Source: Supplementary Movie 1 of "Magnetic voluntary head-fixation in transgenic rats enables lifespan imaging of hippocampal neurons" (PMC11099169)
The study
The authors build a magnetic mount into which rats clip their own head plate and from which they can leave at will, and test it for two-photon calcium imaging of the hippocampus in awake, behaving animals.

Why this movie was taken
It is part of the assessment of brain motion during voluntary fixation. The rat is transgenic and carries the calcium sensor GCaMP6f under the Thy-1 promoter (greyscale, brighter when calcium rises). Dorsal CA1 is imaged through a cannula window at high magnification, in a single focal plane. The three columns are three trials of a long-fixation experiment; columns may be black when no trial is shown in them. Top row: raw fluorescence. Bottom row: the same recording after software motion correction (non-rigid, patch by patch, within the imaging plane only). The study's imaging was acquired at 30 Hz; playback speed, scale and a clock are not given.

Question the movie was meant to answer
How does the image move within and between fixations, before and after correction, and what do the cells and their fluorescence do over time?

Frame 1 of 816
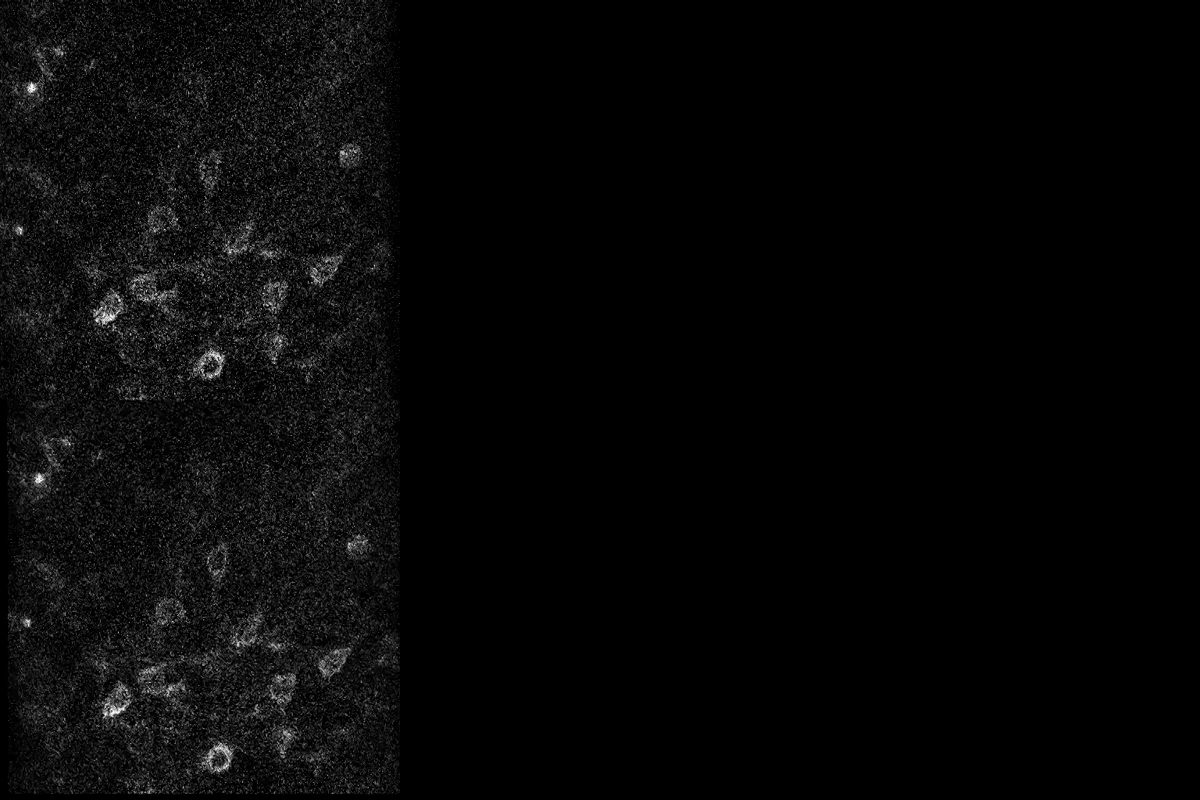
Pyramidal neurons of dorsal CA1 encode location and experience in sparse bursts of spikes. Each burst opens voltage-gated calcium channels, and GCaMP6f in the cytoplasm binds the entering calcium and brightens within tens of milliseconds, then fades over several hundred. The Thy-1 promoter drives the sensor mainly in projection neurons, so most of these somata are probably pyramidal cells. The brain floats in cerebrospinal fluid and can shift against a clamped skull with breathing, heartbeat, licking or postural effort. The experiment asks whether a rat that clips itself in holds the same cells in one thin optical plane, within and between fixations.

Only the first trial is showing. About a dozen somata lie in focus, several as rings with dark centres, because the sensor is largely excluded from the nucleus; this suggests healthy cells cut near mid-height. Most are dim, as expected of cells near resting calcium. One ring and one lopsided soma are brighter, but a single frame cannot separate activity from higher expression or better focus. The small bright spots could be processes in cross-section or autofluorescent granules. The corrected copy places all cells about a third of a soma width away in the same direction, so the tissue sits slightly off its reference position, apparently moving as one block.

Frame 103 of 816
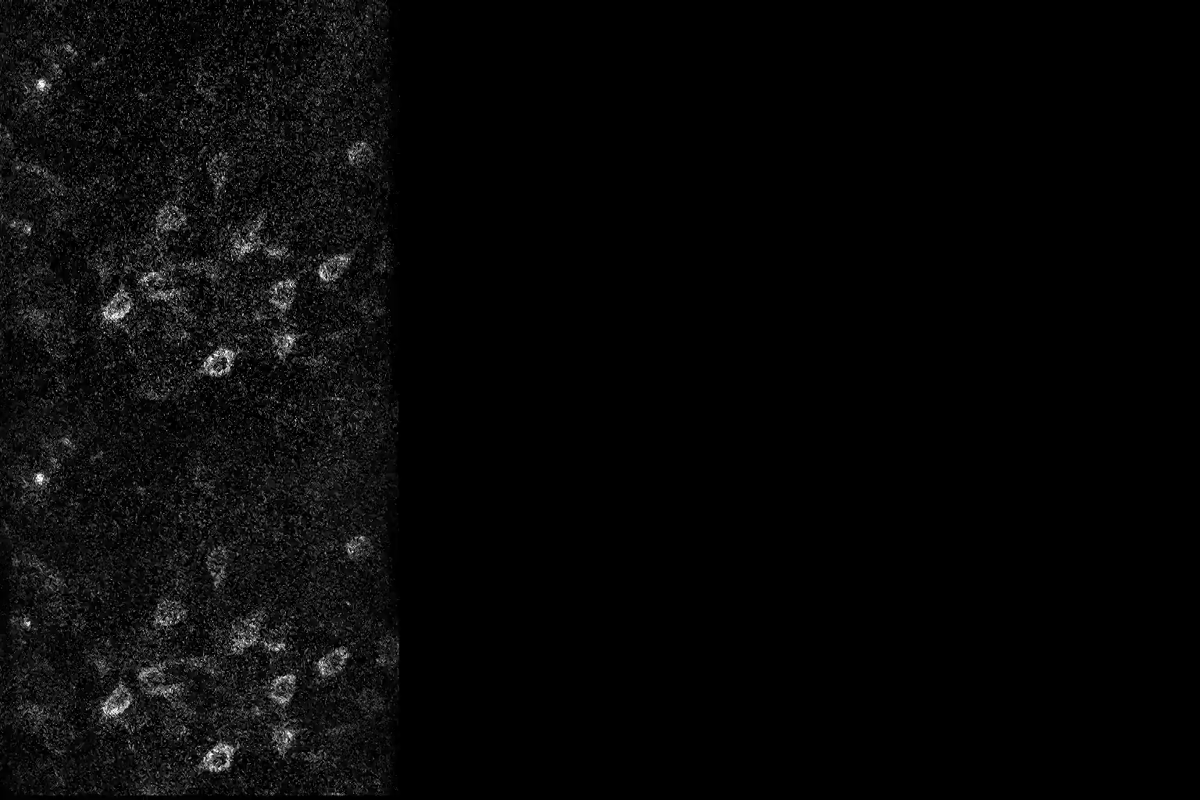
One neuron near the middle of the group fires a probable burst of spikes while its neighbours stay near baseline, consistent with the sparse coding of CA1. Its dim soma becomes the brightest object in the plane by frame 52, with several thin dendrites lighting up; it has largely faded by frame 69 and is close to its starting level by frame 86, as calcium is cleared and GCaMP6f releases it. Tissue motion alone is an unlikely cause, because adjacent cells do not brighten with it. The dendrites may be basal dendrites of a pyramidal cell, though an interneuron is possible.

The ring-shaped and lopsided somata stay bright throughout, which favours high expression or good focus over a brief burst. The raw tissue shifts by less than a soma width, and correction keeps the cells in register. By frame 103, however, the bright ring is more angular and several neighbours have altered outlines even after correction, suggesting a small shift in depth that in-plane correction cannot undo.

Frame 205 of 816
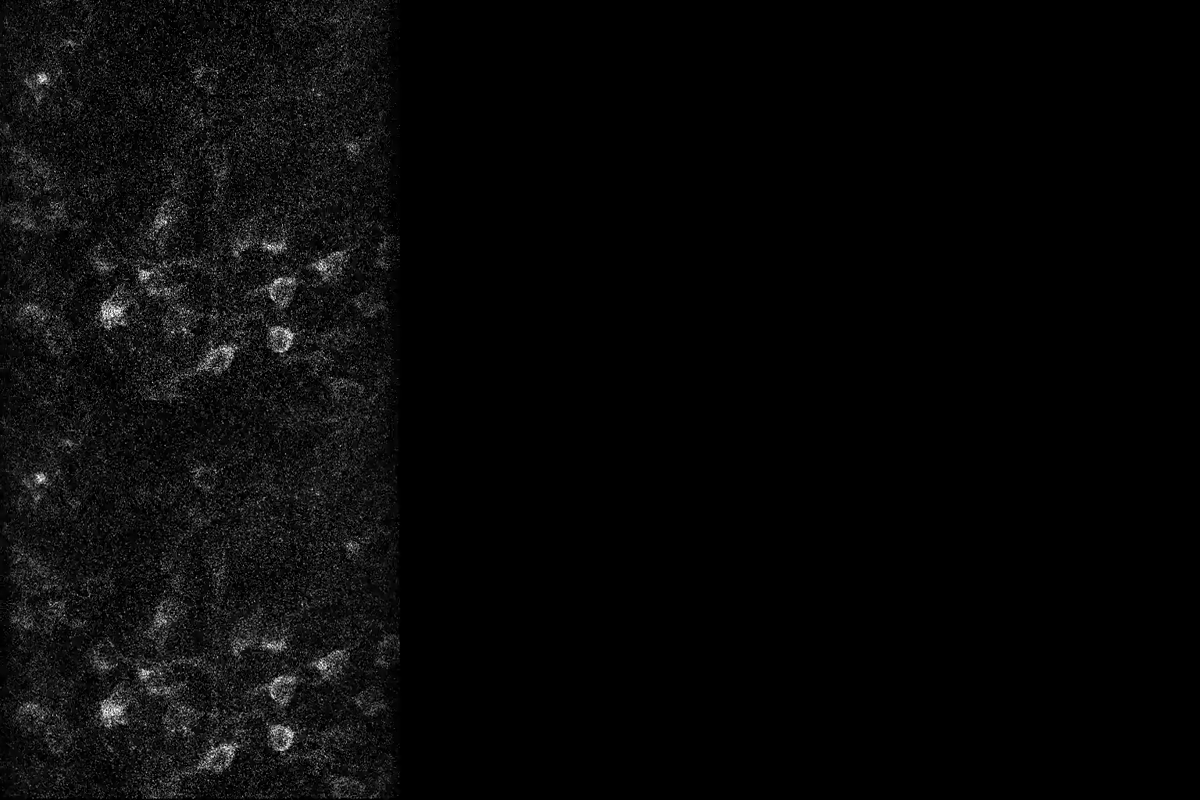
The tissue shifts in depth within this trial, so the fixed focal plane now cuts the same neurons at different heights. Small shifts come first: toward frame 154 the soma at the far edge of the group shrinks while the one beside the bright ring fills out, and by frame 171 both reverse. A larger shift follows between frames 188 and 205. The bright ring loses its dark nuclear centre and shows a tapering process, probably a proximal dendrite, and the lopsided soma becomes a filled patch with short extensions. Meanwhile the soma beside the ring opens into a full ring and faint new outlines appear elsewhere.

These opposite, simultaneous changes fit axial motion better than firing, and they persist after in-plane correction. The shift is probably several micrometres, a sizeable part of a soma's height; posture or effort could drive it, but the animal is not visible. The lopsided cell's brighter core therefore cannot be read as a calcium rise. No clear burst stands out in the sampled frames.

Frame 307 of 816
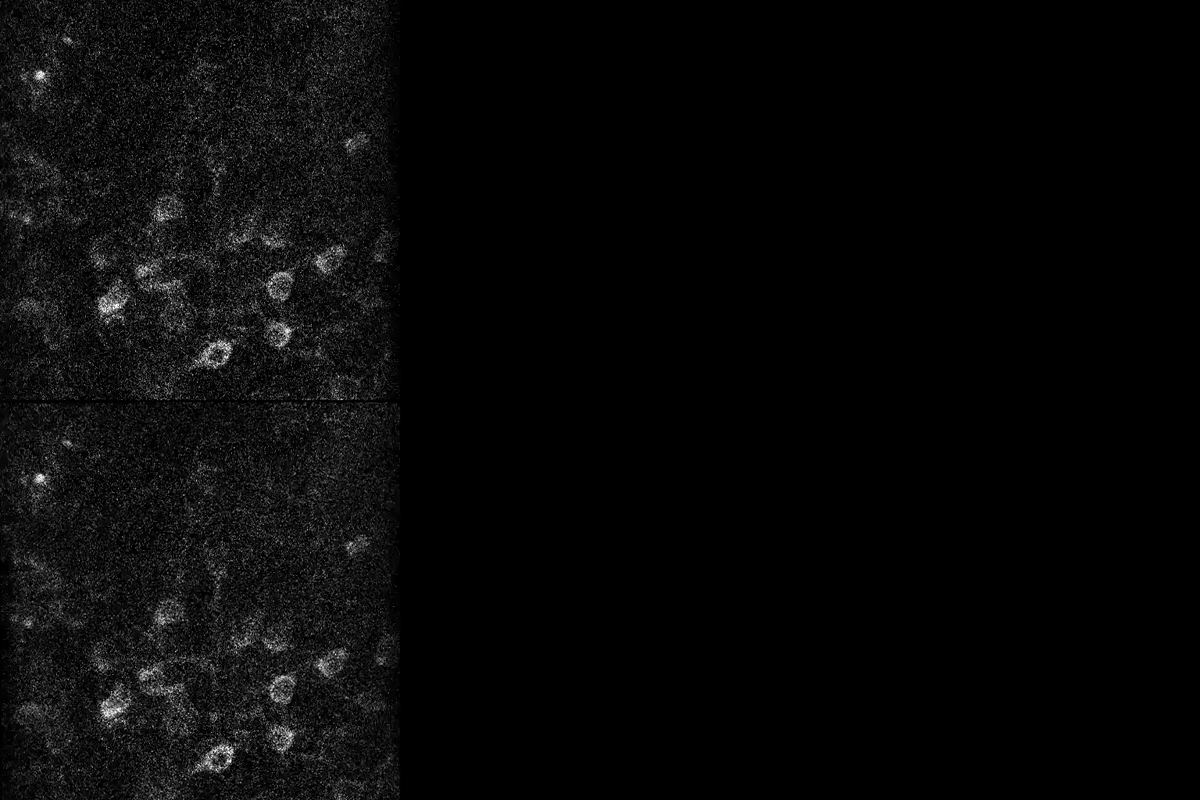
The tissue reaches its furthest point in depth, swings back to nearly the section with which the trial opened, then moves partly out again, so the depth shift is reversible and the cells themselves have not changed. The movement that began before frame 205 peaks near frame 219, where the bright ring is dimmest and its partner soma fullest. The ring recovers its dark nuclear centre from about frame 239. By frame 289 it is a clean annulus and the partner a wisp, as in the first 90 frames. By frame 307 the partner is back and the ring has regained a short process.

The return at frame 289 coincides with the largest in-plane displacement so far, about 0.6 of a soma width, consistent with the brain moving or tilting as a body, perhaps with posture or effort. Correction realigns the cells but cannot restore a missing cross-section, so the partner's dimming is not a fall in calcium.

One change does look like calcium. At frame 233 a cell body or thick process at the field's border, beyond the ring, more than doubles in brightness within two frames and is near baseline by frame 239, while the neighbouring sections hardly change.

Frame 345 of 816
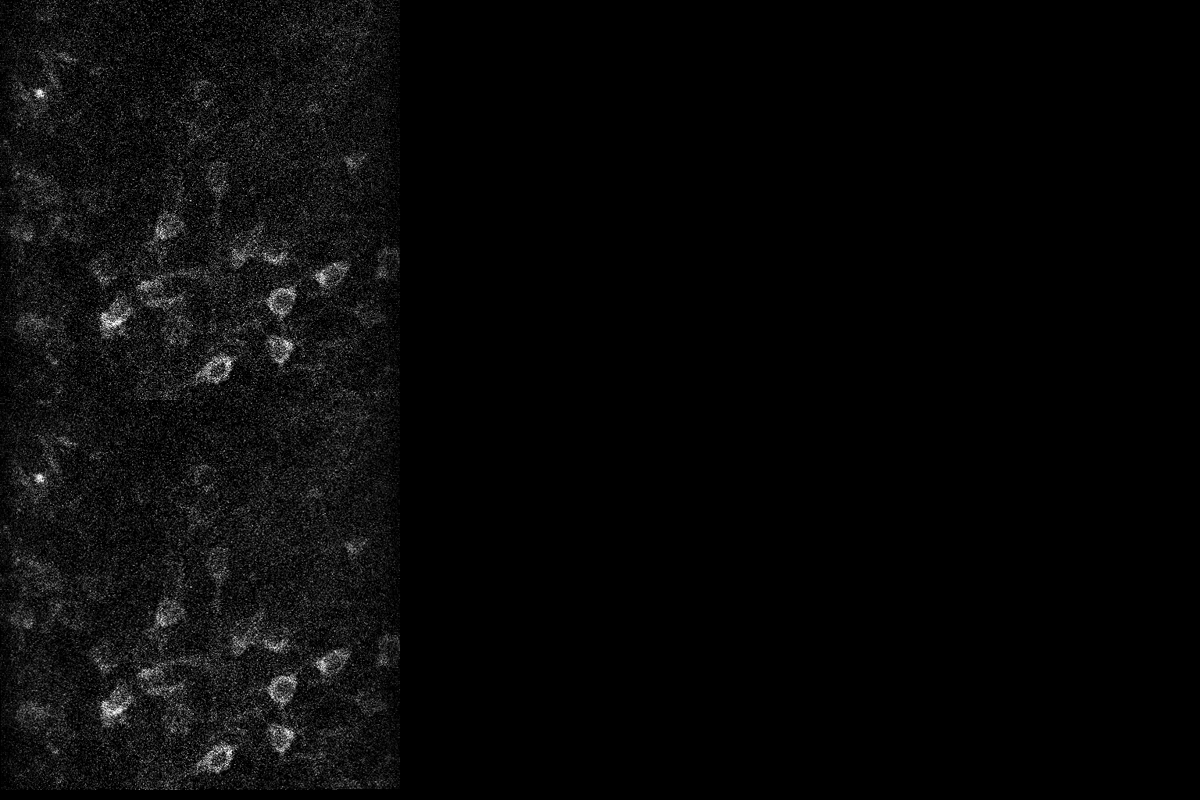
The tissue now moves mostly sideways, with only a modest change in depth. Through frame 339 it shifts back and forth by about a third of a soma width, and between frames 335 and 345 it swings by about 0.8 of a soma width, with somata across the field moving together. The bright ring keeps its dark nuclear centre and short process across that swing, and correction puts it back in place. Large lateral motion therefore need not carry the cells back through focus as it did at frame 289, which suggests the two are partly independent. A change in posture or effort is a plausible driver, but cannot be checked here.

A short process beside the small bright spots in the far corner nearly triples in brightness at frame 329 and fades within about six frames. The surrounding somata keep much the same section, so a brief calcium entry into a dendrite or another thin process is likely; its soma is not identified.

Slower changes look like refocusing rather than firing: the soma nearest the ring takes on a triangular outline with short corners, probably where dendrites leave it, and a dim soma farther up the field gains a thin process.

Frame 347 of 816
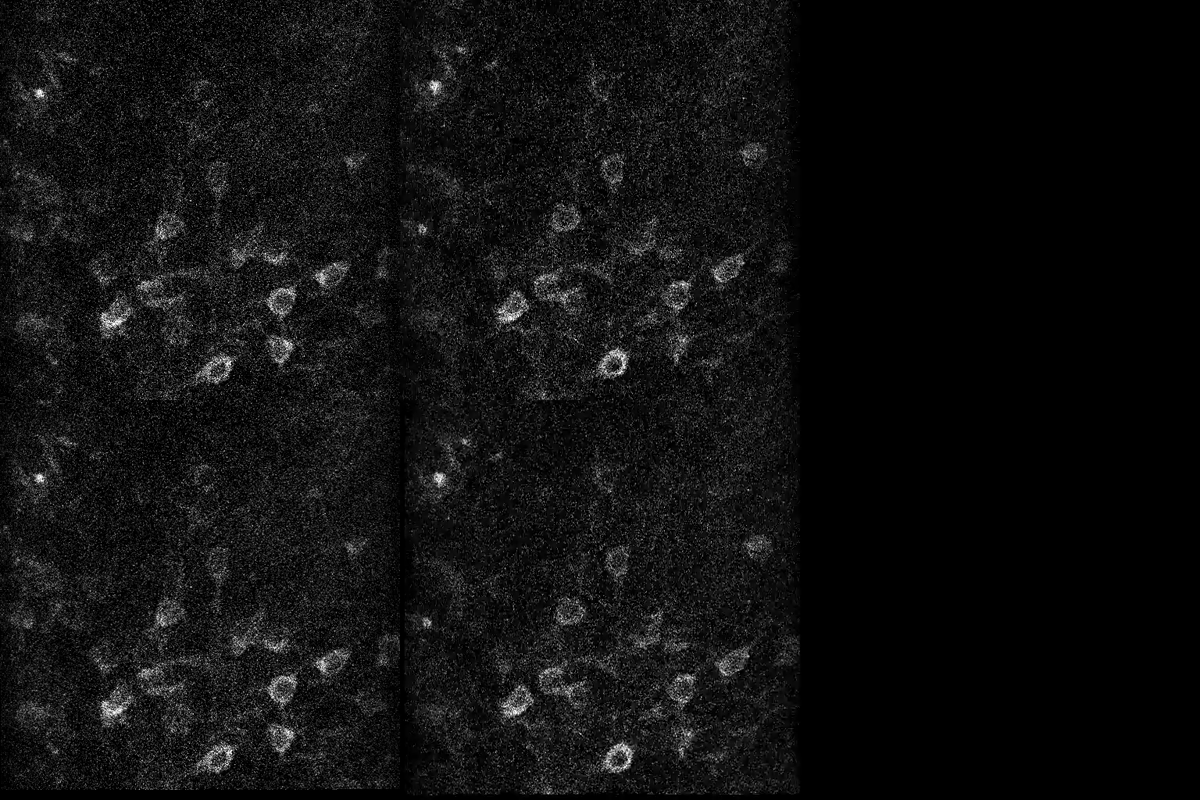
The rat has begun a second fixation, and the same CA1 neurons are back under the objective. The bright ring, its partner soma, the lopsided cell and the chain of dimmer somata farther up the field keep their arrangement, so individual cells can be matched across trials. Before correction they lie only about a quarter of a soma width from their positions at the end of the first trial, all shifted in a similar direction; correction nearly removes this offset.

The depth changes abruptly between the two trials. The bright ring is again a clean annulus without its short process, its partner has thinned to a wisp, and the soma at the far edge has filled out. This is nearly the same section that opened the first fixation, not the one that ended it. The depth motion of the first trial was therefore not a lasting drift, and re-fixing the head has probably returned the brain close to its original height. The ring and lopsided cell are again the brightest somata, supporting high expression. The first trial appears held on its last view, and two frames cannot reveal firing.

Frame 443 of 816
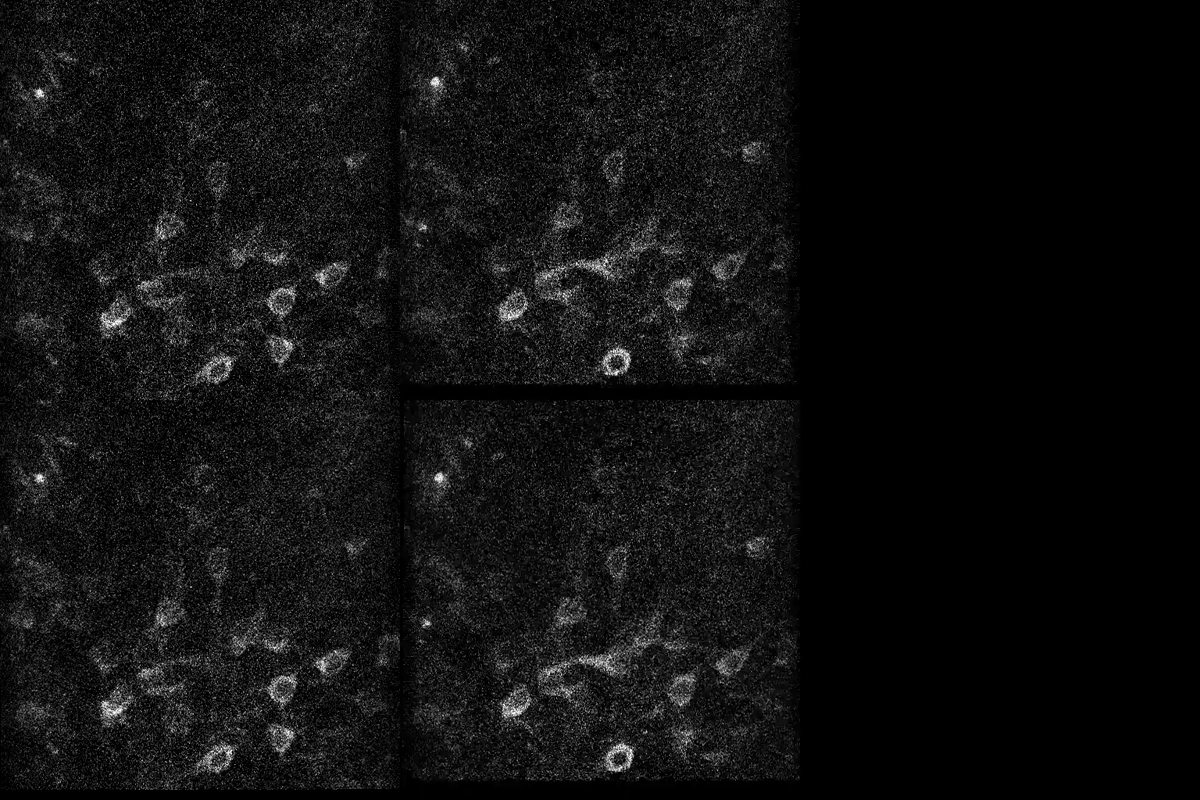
During the second fixation the plane holds steady enough to show separate cells becoming active in turn. At frame 379 a branched process in the far corner lights up and is back near baseline by frame 389; faint fragments close to it had brightened at frame 355. It is probably the dendrite of a neuron whose soma lies outside the plane. The dim, angular soma in the middle group then jumps to almost three times its baseline by frame 393, with thin dendrites radiating from it, and is near baseline by frame 411. Its place, shape and radiating dendrites match the cell that fired in the first trial, so it is very likely the same neuron. It brightens about 45 frames into this fixation, against about 52 in the first.

Between frames 435 and 439 a curved process that widens into a triangle, between the soma beside the lopsided cell and the middle group, rises more than threefold, and it is half-faded at frame 443. The bright ring stays a clean annulus, so this is probably calcium entering a thick dendrite or a grazed soma rather than refocusing. Before correction the cells wander by up to about half a soma width.

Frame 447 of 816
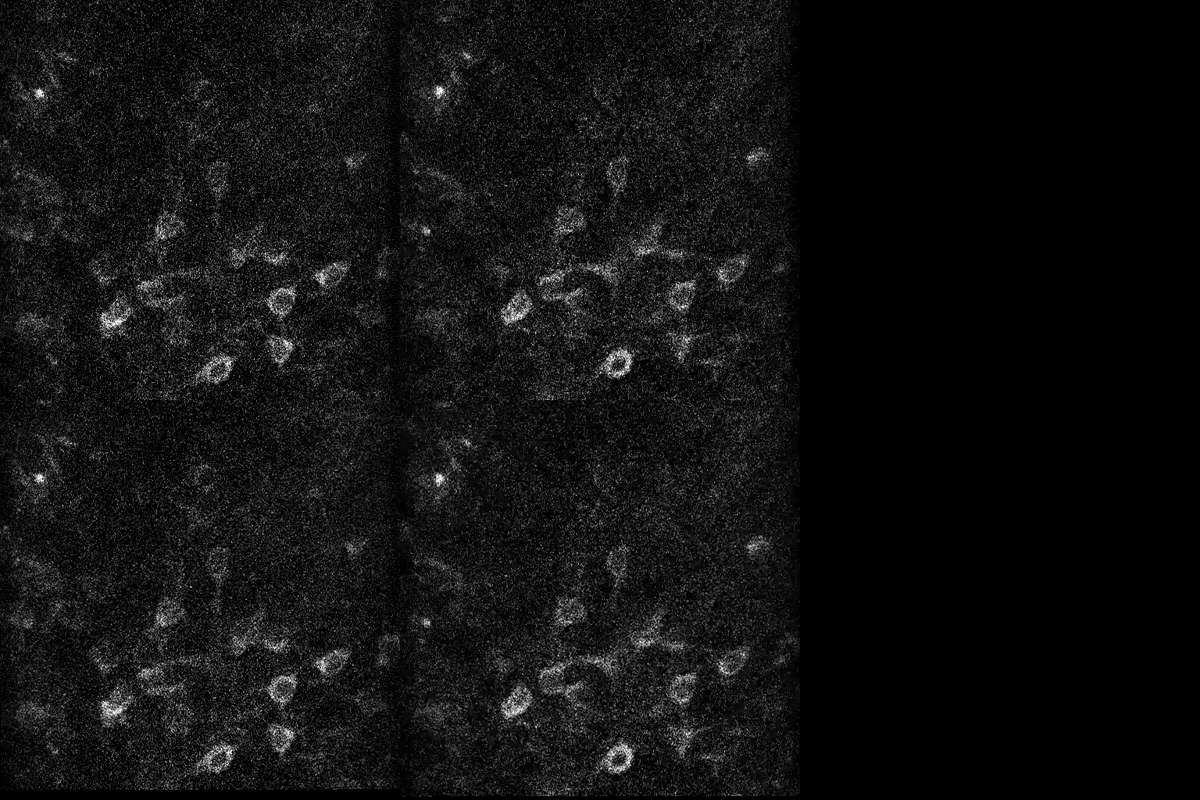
The curved process next to the middle group goes on fading over these few frames, as expected while its calcium is cleared. Its brightness falls smoothly from the peak at frame 439 and is only about half above baseline by frame 447. The tissue also refocuses slightly: the bright ring turns oval with a faint stub of its process, and the angular soma in the middle group shows its branches more distinctly. That shift is too small to explain a threefold rise and a smooth decay, so it probably adds little to the dimming.

Before correction, cells are displaced almost uniformly at frame 443, but at frame 447 those far from the ring are displaced two to three times as far as the ring, up to nearly half a soma width. The brain probably moved while the beam was scanning that later frame, so parts of the field scanned at different moments shifted by different amounts. Patch-by-patch correction removes this.

Around frame 445 about half of the field is blank, yet the visible cells stay in place, so this is missing image data rather than neurons leaving the plane or falling silent.

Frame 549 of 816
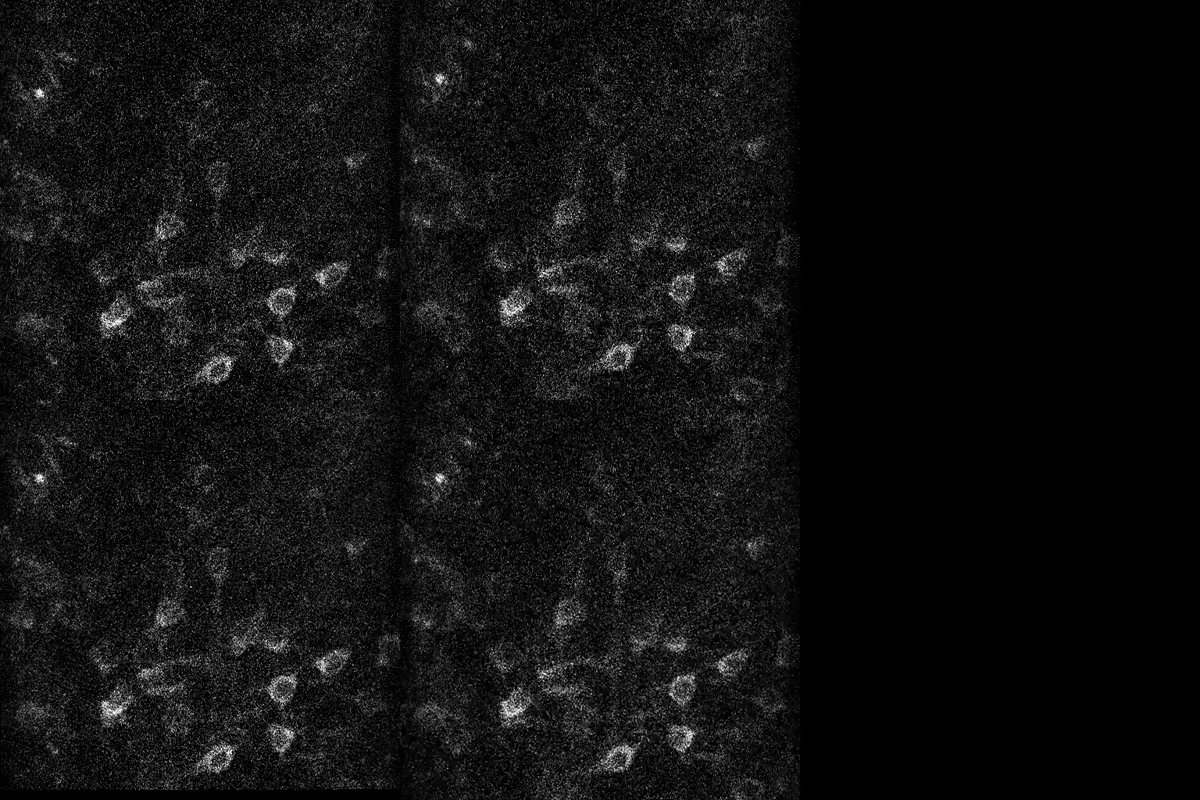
The tissue drifts slowly in depth during the second fixation toward the section seen at the end of the first. The bright ring gradually gains a tapering process and its wispy partner fills out, until by frame 549 the partner again has a triangular outline. The drift is progressive rather than a single step. In the plane the raw cells swing by about 0.7 of a soma width between frames 489 and 503, then settle near their corrected positions.

Several cells also brighten close together in time. At frame 483 the lopsided cell, the soma beside it and a soma of the chain all rise by about a sixth to a quarter in the same sampled frame, and a curved process at the field's edge follows by frame 485. All fade over the next several frames without a matching change in section, so weak coordinated firing is likely, though slight local refocusing could contribute. In mice, synchronous CA1 calcium events often accompany sharp-wave ripples (PMC9640218), but no electrical signal is recorded here. The soma above the ring's partner then peaks at frame 493. At frame 497 a neuron at the field's edge lights up with two tapering dendrites, nearly fourfold above baseline, and is near baseline by frame 507, probably after a brief burst of spikes.

